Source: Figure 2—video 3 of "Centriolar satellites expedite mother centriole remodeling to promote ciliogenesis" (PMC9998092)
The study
The authors made mice lacking PCM1, a protein needed to form centriolar satellites (small membrane-less granules around centrosomes and the bases of cilia), and examined tissues and cells that depend on cilia or flagella, including sperm.

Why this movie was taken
It is part of the description of male reproductive cells in the mutant. It shows live sperm from a Pcm1−/− (null) mouse in medium without methyl cellulose (a thickening agent); companion videos show wild-type and Pcm1−/− sperm in dilute methyl cellulose. The caption says the sperm came from testes; the methods describe dissecting the epididymides (caput and cauda) into M2 medium and imaging in sealed capillary tubes. Single panel, greyscale transmitted light, with no visible fluorescent marker or colour code. No wild-type control is in this file. No clock or scale bar is visible in the supplied frames; frame interval and pixel size are not stated for this movie. The file has 199 frames, about 100 of them distinct.

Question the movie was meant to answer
What do sperm from mice without PCM1 look like, and how, if at all, do they move in medium without methyl cellulose?

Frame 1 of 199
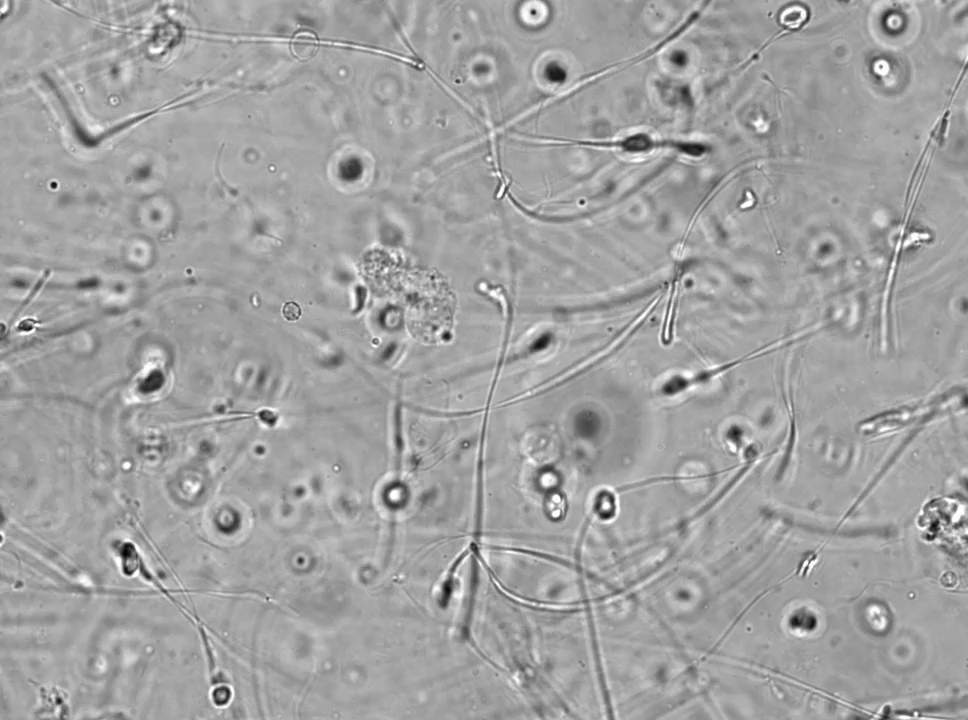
These are sperm from a mouse lacking PCM1, among small round bodies and granular clumps that are probably shed germ cells, detached cytoplasm or cell remnants. A normal mouse sperm has a flattened, hooked head packed with condensed DNA, a midpiece wrapped in mitochondria, and a long tapering principal piece. Inside the flagellum, dynein motors slide the microtubule doublets of the axoneme against one another, and alternating activity on opposite sides turns that sliding into a travelling bend. PCM1 scaffolds the satellites that deliver proteins around centrioles, and the spermatid's centriole templates the axoneme, so losing PCM1 could disturb flagellum building, head shaping or both. The movie tests whether these cells can beat or swim in medium that is not thickened.

At the start, the cells have clearly assembled long flagella, so axoneme growth is not abolished. Several heads look compact, rounded or irregular, with no obvious hook, though tilt and defocus could hide one. Some tails bend sharply or double back near the head or midpiece, and swellings along others may be retained cytoplasm. Many tails cross or lie together, so some cells may be tangled or stuck. One still frame cannot show whether any of these curves is an active bend, and there is no wild-type control here.

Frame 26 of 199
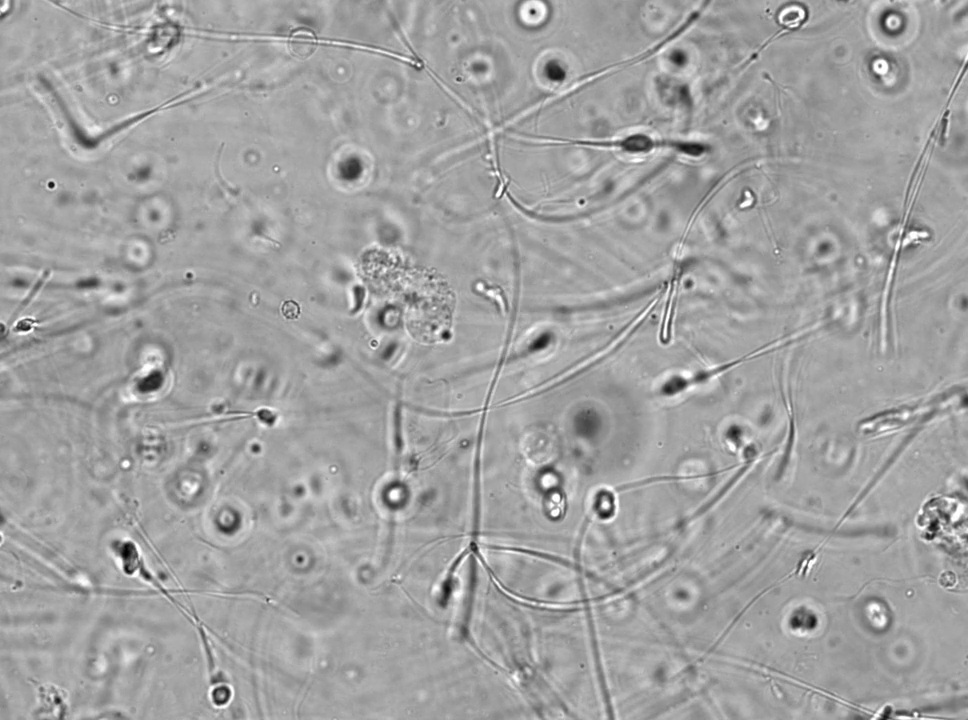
One sperm is beating while the others are still. The long flagellum beside the granular clump swings to and fro about twice, its middle stretch covering about its own width, and the swing reaches each level later toward the thin end. By the thin upper stretch the swing opposes that of the middle, so this is a bend passing along the axoneme, from the thicker, probably proximal, end through the tangle to the tip. Its dyneins are therefore probably sliding the doublets in alternation, with ATP to drive them. The wave is shallow and the cell stays held where tails cross, so it makes no headway.

No other flagellum visibly beats. Sharp folds next to heads and midpieces persist, so they are set bends rather than waves. Stillness in unthickened medium makes high viscosity an unlikely cause. Probably dynein-driven sliding is absent or not coordinated in these cells, through faulty axoneme assembly, lack of ATP or cell death. Immaturity also matters: in normal mice, even sperm from the caput epididymis are immotile (PMC8549708). Without a control here, the movie cannot separate these.

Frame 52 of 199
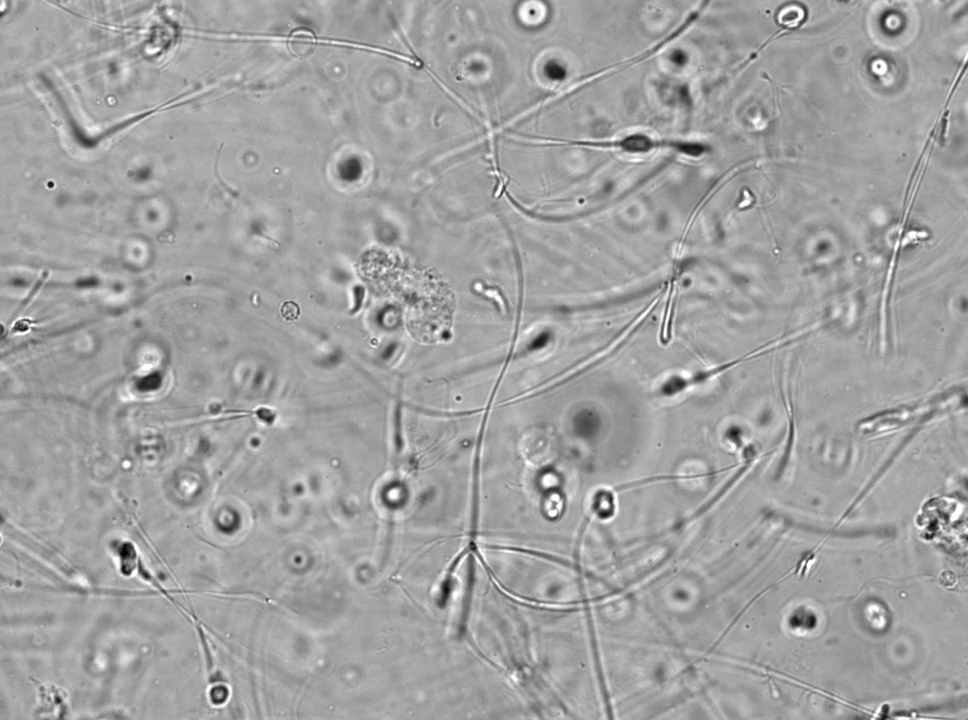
The flagellum beside the granular clump keeps beating, so its motor activity is sustained and not a single twitch. It completes about two more cycles, one every 14 or so frames, and again its middle stretch moves first and the thin upper stretch follows nearly half a cycle or so later. A flagellum swayed at one end by flow would not readily give a regular rhythm with an ordered delay along its length, whereas dyneins switching sides as a bend moves tipward would. The swing is only about one tail width at mid-length, far too small to pull the cell free of the tails it crosses, so the beat yields no progress.

The other sperm make no headway and do not beat. The hairpin folds and sharp angles persist, and heads stay beside the same neighbours, moving only with a slow one-way creep of cells and debris. Specks moving freely nearby show the medium is fluid, though tangling or sticking to the glass could still restrain some cells.

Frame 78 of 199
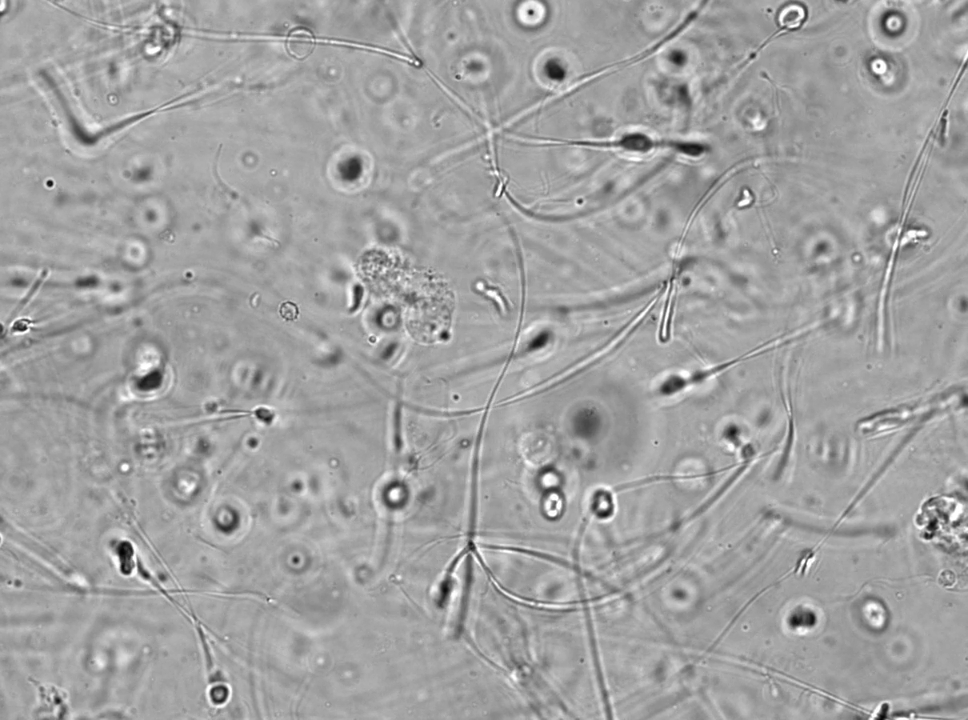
The flagellum beside the granular clump beats more widely, its middle stretch sweeping about two tail widths over some two cycles. The thick piece beyond the tangle and the long stretch on this side move with a smooth progression of delays, so they are probably one flagellum passing through the crossing tails, with the wave entering from the thick end. The upper stretch blurs and sharpens within the cycle, so the beat may also tilt it out of the focal plane. The cell is still held, and the wave moves fluid and neighbours more than it moves the sperm.

The rest remain immotile: heads keep their places and the hairpin and angled tails keep their shapes, with no brief bout of beating. Frozen curves alone do not reveal the defect. In other sperm, ATP loss can lock dyneins onto neighbouring doublets and hold a bend in rigor. The tightest folds look too sharp for a normal beat and are more probably structural; hypotonic swelling alone can fold wild-type mouse sperm into hairpins (PMC5095606).

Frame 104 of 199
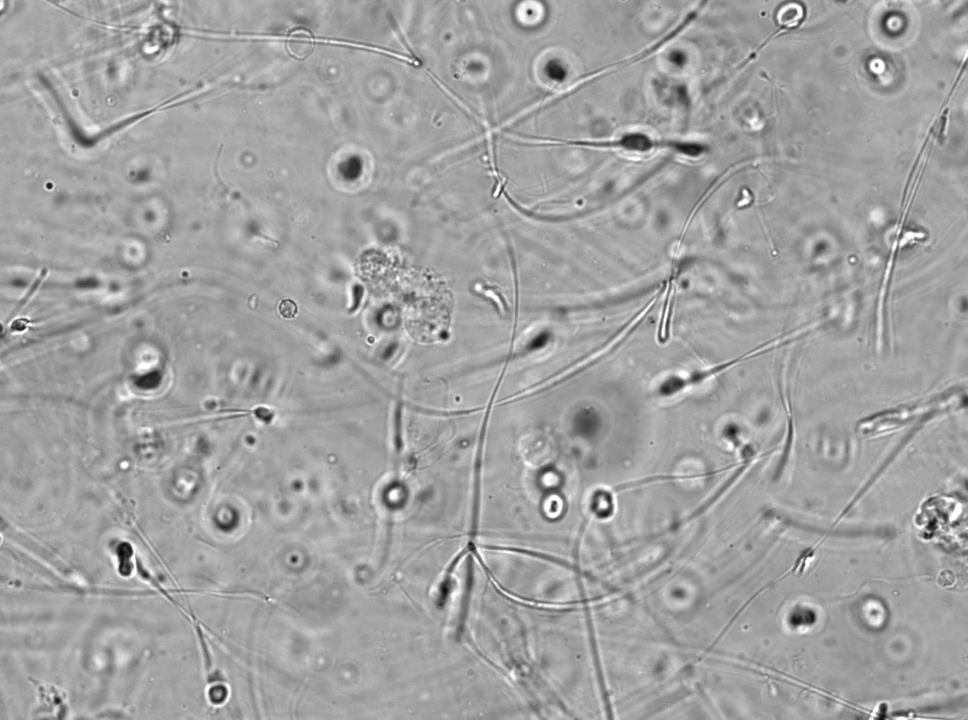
The beat beside the granular clump continues at the same pace, about two more cycles, with the bend still passing from the thick end toward the tip. By the time it reaches the upper stretch it is almost half a cycle behind the middle, so one part swings toward the small bright body as the other swings away. Motion is smallest at the tangle, where the swing passes from one side to the other, so the crossing tails probably act as a loose pivot rather than a clamp. The granular clump and the bright body shiver faintly at the same rhythm, while distant cells do not. Movement that is largest on the flagellum and fades away from it points to the flagellum as the source, rather than to flow pushing it.

The other sperm remain immotile over this interval: heads stay beside the same neighbours, folded tails hold their angles and no wave passes along them. The medium and energy sources they share cannot by themselves explain this, because one neighbour is beating in the same drop.

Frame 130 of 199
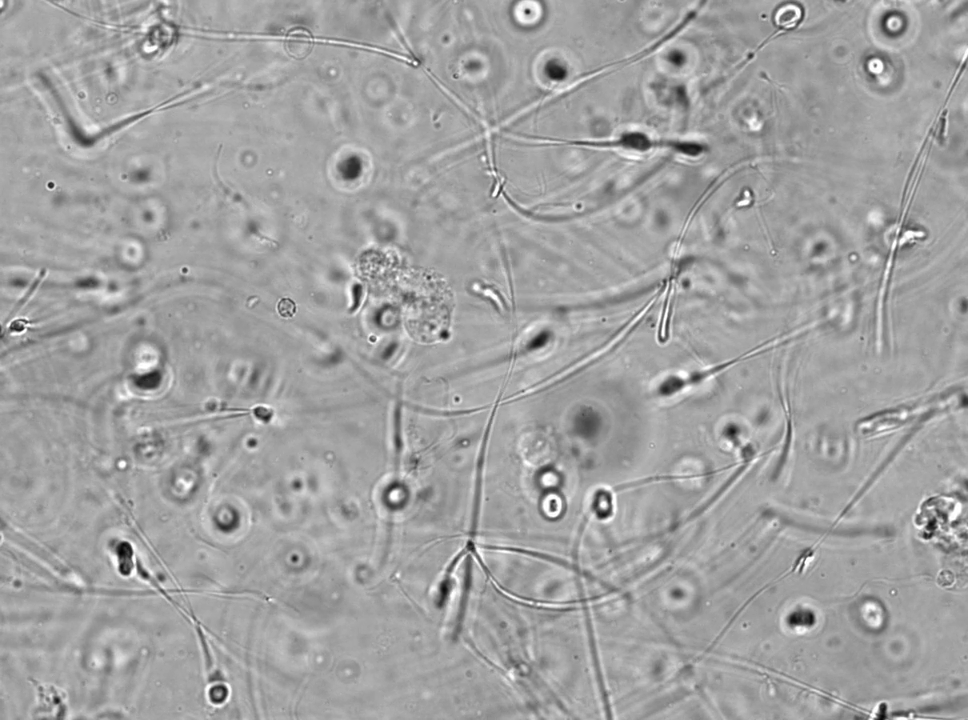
The flagellum beside the granular clump goes on beating steadily, with about two cycles here and no pause. Its upper stretch swings toward the small bright body and away again, lagging the middle stretch by a little under half a cycle, while the thick piece beyond the tangle leads. The upper stretch blurs and thins at parts of the cycle although its neighbours stay sharp, so the bend has probably carried it out of the focal plane.

The axoneme can therefore start bends, reverse them and pass them on, cycle after cycle. What the cell lacks is a wave large enough, or freedom enough, to swim; a small-amplitude beat from weak motors or a stiff tail would look like this, and so would a normal motor working against the tangle. The remaining sperm still neither swim nor beat, and their heads and folded tails hold their positions. One beating flagellum among many does not change the overall picture of poor motility, but it does show that loss of PCM1 need not abolish beating.

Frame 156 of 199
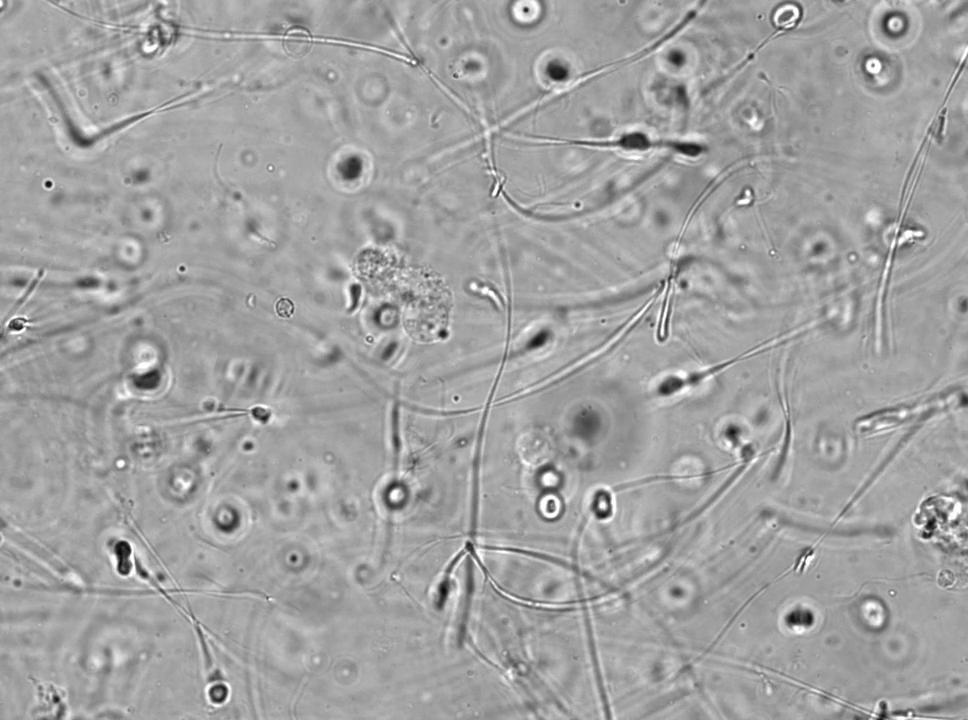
The beating flagellum keeps its rhythm and wave. It swings fully about twice more, its middle stretch covering between one and two tail widths, and the bend again travels from the thick piece, through the tangle, to the thin upper stretch. Through part of each cycle the piece beyond the tangle moves opposite to the stretch above it. Rigid rocking about the tangle could give that opposition, but not the steady delay along the free stretch, where each part reaches its extreme a little after the part nearer the tangle. The upper stretch returns to sharp focus, so its earlier blurring was a reversible tilt or bend rather than loss of the tail.

The other sperm still do not swim or beat. Hairpins and sharp tail angles keep their shapes, and the heads change only by slow drift or slight rolling. Failure to beat in these cells now covers most of the movie, although without a control it cannot be assigned specifically to losing PCM1.

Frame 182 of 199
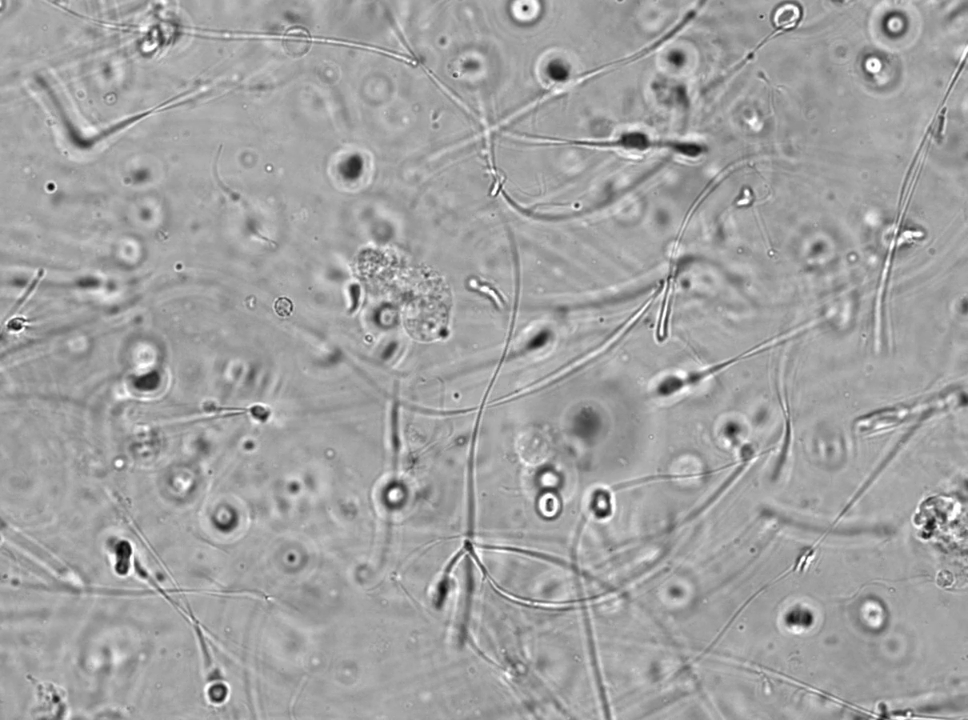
The flagellum beside the granular clump still sends bends tipward, but its rhythm becomes less even. One cycle, from about frame 157 to 177, takes some 20 frames, against 12 to 16 for those before it. Because the upper stretch is almost half a cycle behind the stretch above the tangle, they bow in opposite directions at parts of the cycle, giving a shallow S that deepens and relaxes as each bend passes. The S is the instantaneous shape of a travelling wave rather than a bend growing and relaxing in place. The upper stretch briefly blurs as it leaves the focal plane.

The uneven cycle could reflect unsteady motor switching, falling ATP or a changing contact at the tangle, and one long cycle is too little to choose. Neighbouring tails and debris hardly move apart from a faint shiver close by, so uneven flow is a poor explanation. The other sperm still do not swim or beat, and hairpins, angled tails and heads stay put. Dynein activity and bend propagation are thus not lost in every Pcm1-null sperm.

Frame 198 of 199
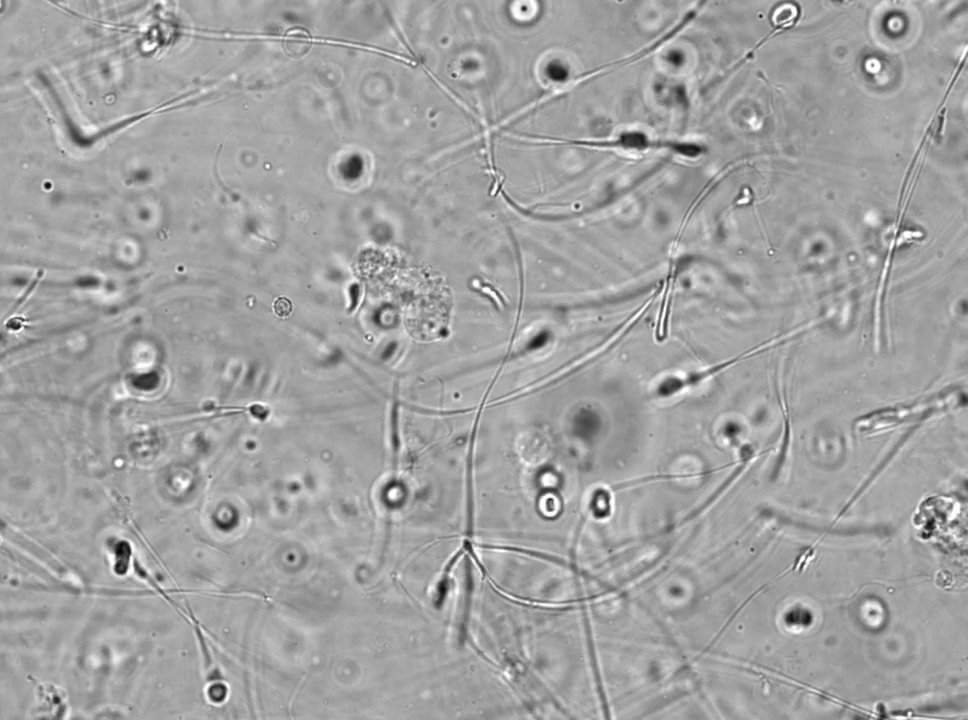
The flagellum beside the granular clump beats to the end of the movie. Its shallow S re-forms as another bend passes from the thicker end toward the tip, with the upper stretch almost opposite in phase to the stretch above the tangle. The last full swing comes about 16 frames after the one before, closer to the earlier pace, so the slow cycle was not the start of a stop. The cell remains held at the tangle and gains no ground.

Overall, these Pcm1-null sperm have long flagella, many folded or angled, and none swims in unthickened medium; one sustains a small propagated beat and the rest show none. In that one cell the axoneme can generate and pass on a wave, so its lack of progress probably comes from low amplitude, tethering or both. In a separate Pcm1 knockout, flagella formed and 38% of cauda sperm were still motile against 90% in controls (PMC12203921), so some residual beating is expected. For the still cells, faulty assembly, immaturity, energy loss, death or sticking remain alternatives, and only a matched wild-type sample could tie the failure to PCM1.

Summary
A sperm flagellum propels the cell when dyneins slide its microtubule doublets in alternation and the resulting bends travel toward the tip. These Pcm1-null sperm have built long flagella, but none swims between frames 1 and 198. Heads keep their places beside the same neighbours, apart from a slow, mostly one-way creep, and hairpin folds and sharp angles persist, so these are set shapes rather than passing waves.

One flagellum beside the granular clump is the exception, and it beats from the first frames to the last. It makes about 14 cycles, one every 14 or so movie frames (about seven distinct images), with one slower cycle between frames 157 and 177. The swing is about one to two tail widths at mid-length. It passes in order from the thicker, probably proximal, end through a tangle to the thin tip, where it is close to half a cycle behind the middle stretch. This is a small travelling wave, most simply driven by dynein. The clump and bright body beside it shiver at the same rhythm and distant cells do not, so passive sway in a flow is unlikely. No frame interval is given; if images were 10 ms apart, as the clocks in the companion sperm movies show, the beat would be near 14 Hz.

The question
The movie answers most of it. It shows that these sperm have long flagella, often folded or angled, and that several heads look compact or irregular, although tilt and defocus limit judgement of head shape. None swims in unthickened medium, and almost none beats. Immotility is not complete, however: one flagellum sustains a low-amplitude propagated beat throughout while held among other tails. In the companion movies, both in dilute methyl cellulose, wild-type sperm have hooked heads and swim with broad waves, whereas Pcm1-null sperm show no beating. The medium differs, so these are not matched controls for this movie. It does not show why the still cells fail: immaturity, death, energy loss or sticking could contribute, as could faulty flagellum assembly.

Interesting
1. One Pcm1-null flagellum passes bends from base to tip. Loss of PCM1 therefore need not abolish dynein activity or bend propagation, and the defect may lie partly in amplitude, energy or the fraction of cells that beat. A separate knockout agrees, with flagella formed but motile sperm reduced to 38% from 90% (PMC12203921). Confidence is high that the wave is real and active, but low on why it is small. High-speed imaging of untangled cells, and ATP reactivation of demembranated sperm, would test whether tethering, motors or energy is limiting.

2. Several tails hold hairpins or sharp angles, some near heads or midpieces. This could reflect a weak midpiece–principal piece junction, retained cytoplasm or osmotic swelling; in Slc22a14-null mouse sperm, similar folds go with a disorganised annulus and are partly relieved by raising osmolality (PMC5095606). I am confident the folds persist, but not of their cause. Septin staining of the annulus, electron microscopy, and matched wild-type sperm at several osmolarities and epididymal sites would separate these.

3. Compact heads without an obvious hook occur among many round bodies. Faulty spermatid head shaping and premature germ-cell shedding are possible, but confidence is low. DNA, acrosome and manchette staining in testis sections, plus germ-cell markers on the round bodies, would show whether shaping fails and what is shed.

